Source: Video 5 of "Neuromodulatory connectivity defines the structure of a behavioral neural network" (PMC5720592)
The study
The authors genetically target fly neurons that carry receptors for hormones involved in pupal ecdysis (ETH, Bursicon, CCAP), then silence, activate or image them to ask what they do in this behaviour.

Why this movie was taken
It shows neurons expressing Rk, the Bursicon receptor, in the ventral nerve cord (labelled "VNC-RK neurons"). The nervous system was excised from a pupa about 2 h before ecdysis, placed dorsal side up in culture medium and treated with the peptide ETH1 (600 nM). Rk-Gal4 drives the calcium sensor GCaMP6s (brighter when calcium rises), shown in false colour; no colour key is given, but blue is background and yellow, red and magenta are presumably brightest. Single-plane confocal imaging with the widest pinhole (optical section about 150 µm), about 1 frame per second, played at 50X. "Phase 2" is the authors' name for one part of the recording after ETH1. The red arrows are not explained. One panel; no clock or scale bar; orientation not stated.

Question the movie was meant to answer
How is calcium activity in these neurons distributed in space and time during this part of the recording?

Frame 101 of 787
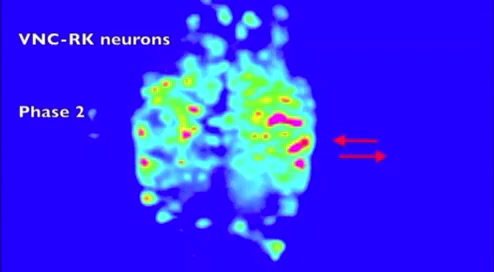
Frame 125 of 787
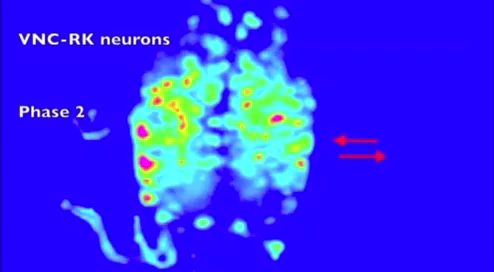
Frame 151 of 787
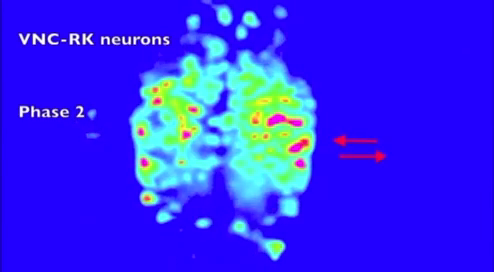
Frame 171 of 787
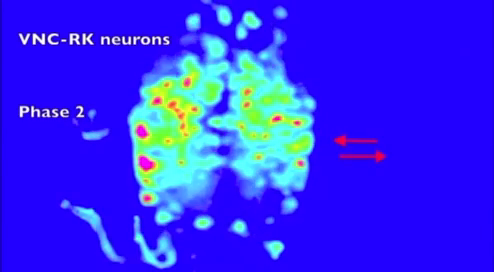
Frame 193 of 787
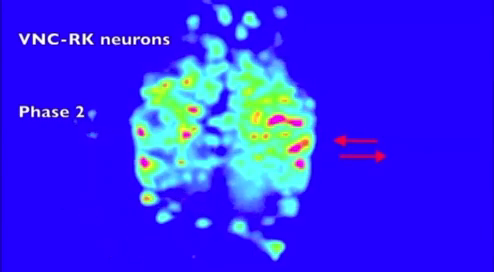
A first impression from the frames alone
One focus is active at handovers and falls during either side's burst, so it runs at about twice the per-side rhythm. Seen: this focus is bright early in bursts of both sides (125, 243, 289, 333, 360, 764) and lower a few frames later in the same burst (135, 248, 292, 337, 771). It is also bright in several quiet intervals (472, 607-609, 719, 787). It is low at 509-517, 629 and 652, so the rule is not absolute. Inference: it could be a cell or neurite active between bursts and inhibited by both half-centres, or a correlate of the switch itself. Two overlapping structures of opposite phase within the thick section could imitate this.

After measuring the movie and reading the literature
One nerve-cord spot pulses with both sides' bursts
In one isolated fly pupal nerve cord whose left and right halves take turns being active, a spot near the back of the left edge lit up briefly at the start of each of the first 16 bursts, 8 on each side, but much less reliably in later right bursts.

The limits come first. This is one focus in one preparation, seen in false colour; whether it is one cell, is inhibited, or influences the rhythm cannot be tested here, and the rule weakens with time.

Early in Phase 2 the two halves of the cord burst alternately about every 46 frames. A spot at the hindmost left edge pulsed in 8 of 8 left and 8 of 8 right bursts beginning before frame 360, each time falling while that side was still strongly active. Its period is 22.9 frames, half that of the side averages, and raw colours agree. The same event test found side-locked pulses elsewhere and no other measured focus that passed fully on both sides, though three passed partly. Drift, about two pixels, and saturation do not explain it. After frame 360 it behaved this way in 6 of 7 left but only 2 of 5 right bursts.

The first reader proposed activity at handovers. I tested this: the fall of each pulse is timed more tightly to the start of the ongoing burst (SD 1.8 and 1.6 frames) than to the end of the opposite burst (5.8 and 3.2). 'Early in either side's burst' is therefore the better description. A posterior source recruited by whichever side starts fits, since pupal swings travel forward from the posterior end. Inhibition by both sides remains inference: the long late plateaus suggest the pulse is cut short in bursts, but some local right-hand sites are active during them, and simple regressions fail.

In what appears to be the same preparation, the spot rose slightly with 5 of 5 left and 0 of 4 right bursts in Phase 1, and around or after five bilateral peaks in Phase 3. Doubling was thus seen only in Phase 2. This, with the late loss of right pulses, also suits two stacked sources of which only the right-locked one comes and goes. The two response maps coincide, which excludes clearly separate neighbours but not stacking within 150 µm. I put a shared source at about 50% and two sources at about 33%.

The paper plots whole-side traces and ROI frequencies, some above the global rate, but no such focus. Nearest in print is bilateral posterior activation at wave start in the larval cord (PMC4637366). What remains new is one Rk focus joining both sides' bursts during alternation. It is real, modest, and needs the authors' other preparations and resolution in depth.

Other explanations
1. Two overlapping sources, one per side, in the 150 µm section (about 33%). For: the Methods allow it and the authors say ROIs may not be single cells; Phase 1 shows the left-locked part alone (5 of 5 left, 0 of 4 right); in late Phase 2 left and right pulses dissociate (6 of 7 left, 2 of 5 right). Against: coincident response maps, which do not exclude stacking in depth; both would need the same short early profile.

2. A handover switch or cell inhibited by both half-centres (about 8%). For: in right bursts F's fall is within 6 frames of the L edge's fall (7 of 7). Against: worse timed to the opposite side's end than to own-burst onset on both sides; 3 of 5 late right bursts start without it; plateaus do not force a switch; not doubled in Phases 1 or 3.

3. Contralateral brace correlate (about 7%). For: PMC8331185 describes a brace opposite the swing, and left foci (193,109) and (186,135) fire only with right bursts. Against: the brace goes anterior then posterior and appears as swings slow, while F fires at onset from the first cycles; Rk cells that are also glutamatergic look few (Fig 3A).

4. Artefact (about 2%). Against: haze at 46.3 frames, drift about 2 px, raw colours agree. The haze ring does pulse in 3 of 8 early right bursts, as expected from spill of F itself.

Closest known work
Nearest: PMC4637366 (opened, passages). Larval isolated CNS: posterior segments are active on both sides at the start of forward waves, and asymmetry is confined to more anterior segments. Same: bilateral posterior recruitment at wave start. What is left as new: a single left focus in Rk neurons of the pupa pulsing with both sides' bursts during left-right alternation, lost in other phases.

PMC10409504 (opened, passages): larval GABAergic A31c, found in a screen for cells active between waves; with A26f it sets the interwave duration. Same: activity tied to the interval between waves. Differs: identified cells, causal tests, symmetric waves.

PMC8331185 (opened, passages): pupal muscles; posterior-to-anterior swings and contralateral brace. No neurons imaged in the passages read.

PMC8716061 (opened, passages): pupal motoneurons after ETH alternate at 33.4 s; no doubled unit in the passages read.

PMC4559423: search listing only, not opened.

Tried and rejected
Regressions on side levels, product and onsets: poor and not generalising. Whole-frame 2f map: other doubled patches exist, mostly weak and at borders between left- and right-locked tissue; F has the strongest 2f amplitude. Half-rise lags for right bursts failed because the window caught the previous pulse; upcrossings replaced them. Video 7 registration was imperfect (4 px global, about 8 px at F), and the global-shift ROI gave F-versus-site correlations of at most 0.3; F was re-measured locally, where left rises are small (6-22 units). In Video 6 the F cross-correlations are modest (0.27-0.57). Muscle movie at 5-frame sampling: uninformative. My first draft gave pulse lengths of 10-18 frames and called the plateaus silent on both sides; a check corrects both. All amplitudes are ordinal.

